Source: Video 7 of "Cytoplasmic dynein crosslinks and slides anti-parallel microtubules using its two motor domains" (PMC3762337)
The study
The authors use purified proteins in flow chambers, imaged by TIRF microscopy, to ask how the motor dynein acts on pairs and bundles of microtubules, and which parts of dynein matter. They also test shortened dyneins in human cells.

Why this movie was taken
It is a check on one purified motor, Dyn1 387kD, a shortened yeast dynein heavy chain that keeps its own dimerization region but has no accessory subunits. There are no cells. Green is GFP on the dynein. Blue is the track microtubule; in this type of assay it is fixed to the glass by biotin and streptavidin. Red is the transport microtubule, added afterwards and held to the track by dynein; the assay is then run in buffer with ATP. Single panel, a small crop around one microtubule pair. 28 frames covering 120 s in total, so about 4.4 s apart if evenly spaced. No scale bar or clock is given.

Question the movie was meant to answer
How do the green dynein spots look and behave on the two microtubules, are they similar or different in brightness, and does either microtubule change position over time?

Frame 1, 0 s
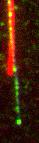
The system is a minimal motor-filament assembly: a microtubule fixed to glass, a second transport microtubule held beside it, and a shortened yeast dynein that retains two dimerized motor domains but has no accessory subunits. On a single microtubule, each motor ring uses ATP binding and hydrolysis to release, swing and rebind its stalk, carrying the dimer toward the minus end. Between two microtubules, a dimer could place one motor domain on each and slide them apart. The experiment asks whether the heavy chain alone can do this, and GFP brightness helps judge whether the crosslinking motors are similar-sized assemblies or larger clusters.

At the start, the microtubules are paired over much of their length, and the transport microtubule ends partway along the track, leaving a stretch of track exposed. Dynein occupies both regions: GFP spots dot the pair, one sits beside the transport microtubule's end, and more line the exposed track. The brightest spot on that stretch lies near the track's visible end, probably several dimers gathered at a minus end, though an aggregate is possible and polarity is unmarked. Strong transport-microtubule signal complicates comparing spot brightness in the overlap, and one frame cannot yet show stepping or sliding.

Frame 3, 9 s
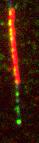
The dyneins are sliding the transport microtubule along the fixed track, so the shortened heavy chain can drive sliding without accessory subunits. Both ends shift the same way: the leading end advances by similar amounts in each interval, and the trailing end, first visible at 4 s, follows and exposes track behind it. The bright end spot does not move, which argues against stage drift, and steady travel along the track argues against diffusion.

Motion toward that spot supports its being at the track's minus end. Probably one motor domain of each dimer walks on the track and the other grips or walks on the transport microtubule; if both walk, antiparallel polarity would let their efforts add.

The leading end, initially splayed off the track, swings across and aligns by 4 s, probably captured by further crosslinkers. The dynein spot beside it stays almost in place as the microtubule passes, then dims, so not every motor travels with the cargo.

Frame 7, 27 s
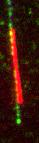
The dyneins keep sliding the transport microtubule toward the bright end spot at a nearly even pace, closing about three-fifths of the original gap by 27 s. Both ends advance together, so the filament is being moved intact, not growing at one end and shrinking at the other. The pace changes little, if anything quickening slightly, while the overlap length also stays about the same; this fits many motors sharing a light viscous load, with speed probably set by their stepping rate.

One dynein spot ahead of the leading end stays almost still on the track, meets that end at 18 s and is covered by 22 s. It may have a domain held on the track while another engages the passing filament, but an inactive motor would look similar. Closer to the track's end, another spot creeps toward the bright end spot, at roughly a third of the sliding speed. This may be slow walking toward the presumed minus end on bare track, though brightness shifting between neighbouring motors could mimic it. The track uncovered behind also carries dim dynein spots, so motors remain there or bind anew.

The leading end stays close alongside the track, so the contact made early in the movie has held.

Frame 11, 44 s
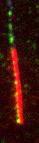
The dyneins have now carried the leading end of the transport microtubule to the track's presumed minus end, where it draws level with the bright spot by 44 s and just passes it. The pace stays roughly even, and both ends still advance together. The bright spot is neither pushed nor dragged as the filament runs alongside, so those motors remain held at the track end and do not visibly block sliding.

A smaller dynein spot just ahead of the leading end stays put until it is covered by 40 s. Within the overlap, one spot keeps its place on the track as the transport microtubule moves past. This probably means some motors hold the track while stepping along the transport microtubule, though inactive motors or rapid exchange at one site could look similar.

Another, brighter spot behaves differently. It lies inside the overlap at 27 s, is passed by the trailing end from about 31 s, and creeps in the direction of sliding at roughly a quarter of the filament's speed, so it falls behind on bare track. Dyneins walking equally on both filaments should travel at half the sliding speed, so this spot probably holds motors that are slowed or mostly held on the track; brightness shifting among close neighbours could also contribute. Other spots on the uncovered track stay put.

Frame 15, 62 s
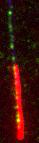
The dyneins push the leading end of the transport microtubule well past the track's presumed minus end, so about a quarter of the filament now overhangs while motors on the remaining overlap keep driving it. Both ends advance more slowly after 53 s, by roughly a third. Losing motor contacts as the overlap shortens could explain this, but most of the overlap remains and two intervals are too few to be sure.

The bright spot still holds its place at the track end, and the overhang carries almost no dynein signal beyond a faint extension just past that end at 62 s. Most motors therefore seem to stay with the track rather than ride off on the cargo. One exception is a dim dynein spot just inside the trailing end, which keeps pace with it from 53 to 62 s; it may be bound to the filament's end, or walking along the track at the same speed. If the two filaments are antiparallel, that trailing end is the transport microtubule's minus end, where walking motors would collect.

Behind the trailing end, the bright creeping spot moves farther toward the presumed minus end by 53 s, still more slowly overall than the filament, then dims. It probably reports dyneins walking on bare track, which would support the assumed polarity, though exchange of motors could mimic it. Its neighbours farther back stay put. A new spot at 62 s on track already uncovered suggests fresh binding.

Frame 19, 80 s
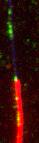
The dyneins keep driving the transport microtubule past the track's presumed minus end, but unevenly. Its trailing end returns almost to the earlier full pace before 67 s, then covers less in each interval, down to about half by 80 s. Because the pace first recovered while overlap was shrinking, and more than half the overlap remains, motor loss alone is a poor explanation; drag from stationary motors could contribute. The leading end has left the field, so only the trailing end reports sliding.

The dynein spot just behind the trailing end follows it about half again as fast and reaches it by 80 s. This is the clearest sign yet that motors walk along bare track toward the presumed minus end, here near the filament's earlier, faster sliding speed, as if that speed were close to unhindered walking. Yeast dynein is known to walk without dynactin [PMC3438448].

A faint dynein spot just beyond the track end moves outward with the overhang from 62 to 71 s at the filament's speed, so at least one motor probably rides on the transport microtubule.

Farther back, dyneins gather into a bright patch that extends toward the presumed minus end, while the track ahead loses most of its signal. Slow or stalled motors holding up others, or fresh binding, could explain this. Along the overlap, the track-end spot spreads into a longer patch by 80 s while its total signal changes little, so its motors seem to redistribute rather than leave.

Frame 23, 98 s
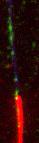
The dyneins keep sliding the transport microtubule past the track's presumed minus end, now faster again. Its trailing end picks up straight after 80 s, slows briefly to 89 s, then averages close to its original pace to 98 s. Because sliding recovers while the overlap shrinks from about three-fifths to little more than a third of the filament, overlap loss alone does not explain the earlier slowing. Drag from motors that hold and then release is a plausible alternative.

The dynein spot that had caught the trailing end stops there, brightens at 84 s, then dims as the filament leaves, so its motors did not stay with the cargo. The spot just behind the end at 98 s was already present inside the overlap from 84 s at the same place on the track, so the filament uncovered it. Another spot holds its place until the trailing end reaches it. The track-end patch persists to 93 s, then drops sharply at 98 s while spots nearby stay bright. Its motors may have detached, or been lifted out of the thin illuminated layer at the glass; one frame cannot separate these.

Farther back, a small dynein spot leaves the bright patch after 89 s and travels toward the presumed minus end faster than the filament, while the patch's brightest part stays. Walking and stalled dyneins therefore probably coexist.

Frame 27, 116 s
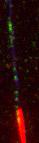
The dyneins still slide the transport microtubule past the track's presumed minus end. Its trailing end keeps nearly the original pace to 107 s, then slows, moving only about a third as far in the last interval as in the first. The slowing comes once the overlap falls to about a quarter of the filament, so too few motors may now remain, though earlier slow stretches at much longer overlap show that overlap alone does not set the pace.

The track-end patch, nearly lost at 98 s, regains part of its signal by 111 s at the same place. Motors may have rebound or walked in to the presumed minus end, or returned to the illuminated layer, so its loss was not permanent. At 116 s the overhang swings sideways while the trailing end keeps its contact beside the track, where this dynein signal persists. The filament now seems to pivot about a short set of crosslinks, its free part probably moved by thermal motion or flow.

Two dynein spots exposed behind the trailing end hold their positions to 116 s, though their brightness varies. They are track-bound motors left behind, inactive or stalled, not followers. Farther back, the small travelling spot outpaces the filament to 102 s, then slows and dims, while the bright patch's core stays put. Mobile and stationary dyneins thus still share the track.

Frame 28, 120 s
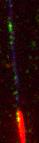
The dyneins slide the transport microtubule a little farther past the track's presumed minus end, with the trailing end still advancing slowly. Two dynein spots in the short remaining overlap stay almost in place while that end draws nearer to them, so these motors are probably anchored on the track and step along, or simply hold, the passing filament. They occupy the place of the original track-end patch, and their signal rises by about half from 116 s while most of the track does not brighten. Fresh binding or arrival at the presumed minus end could explain this; one frame cannot exclude motors brought closer to the glass.

Of the two stationary spots exposed behind the trailing end, the nearer one nearly disappears, probably by detachment or bleaching; the other persists. The far bright patch keeps its core.

Over the movie, dynein spots differ clearly in brightness, from faint spots to large patches, probably reflecting different numbers of motors. The track stays put while the transport microtubule slides one way, so this accessory-free heavy chain suffices for sliding, although many visible motors barely move.

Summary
A truncated yeast dynein heavy chain dimer, without accessory subunits, crosslinks a glass-bound track and a transport microtubule and slides one along the other. Its motor domains probably engage both microtubules, each stepping with ATP toward its microtubule's minus end.

From 0 to 53 s, the dyneins move the transport microtubule at a nearly even pace toward, then past, a bright, stationary dynein spot, probably at the track's minus end. Both microtubule ends advance together, so the filament slides rather than grows. The leading end reaches that spot by 44 s, and by 62 s about a quarter of the filament overhangs. Sliding becomes uneven: slower from 53 to 62 s, near full pace to 67 s, falling to about half by 80 s, close to the original pace from 89 to 107 s, then slow to 120 s, when only a short overlap remains. At 116 s the overhang swings while the trailing end keeps its contact.

Many dyneins stay in place on the track. Others move toward the presumed minus end, some creeping and some as fast as the filament or faster, and a bright patch builds up far behind the cargo. The track-end patch drops sharply at 98 s and brightens again by 120 s.

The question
Clearly for movement, partly for the spots. The transport microtubule slides in one direction while the track stays put; compare its trailing end at 27, 62, 98 and 120 s.

Dynein spots differ in brightness. Many are faint to moderate, but the end spot at 0 and 27 s and the rear patch at 98 and 120 s are much brighter. Most hold their place on the track. A few travel: one creeps (27–53 s), one chases the trailing end (62–80 s), one leaves the rear patch (89–102 s). Most spots do not ride with the transport microtubule. Two dim ones may: one just inside its trailing end (53–62 s), which could instead be walking on the track, and one on the overhang (62–71 s). Total GFP along the track falls to about a third over the movie, probably mostly bleaching, so slow dimming is weak evidence for motor loss. Without a single-dimer GFP standard, the movie cannot say how many motors each spot contains.

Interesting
1. Sliding depends only weakly on overlap. The pace is still about nine-tenths of its early value while overlap falls from about a third to a quarter of the filament (98–107 s), yet it slowed earlier with over half the overlap left. It drops to less than half below a quarter. A few motors may suffice, with slow stretches set by motors that hold and release. The walker at 62–80 s moves at about the fastest sliding speed, fitting sliding limited by stepping. Moderately sure, because the track end is inferred. Test: vary dynein density and measure speed against overlap and motor number.

2. Dynein stays mostly with the track; the overhang carries little signal. The two motor domains may hold the two filaments unequally, or loading the track first may leave few motors free to bind elsewhere. Fairly sure of the observation, unsure of the cause. Test: reverse the loading order and track single dimers in overlaps.

3. Dynein gathers in a patch away from the presumed minus end while another spot leaves it (80–102 s). Stalled motors or a lattice defect could cause a jam. Low confidence. Test: use polarity-marked tracks, calibrated GFP brightness, and a wash to see whether patches recur at the same site.

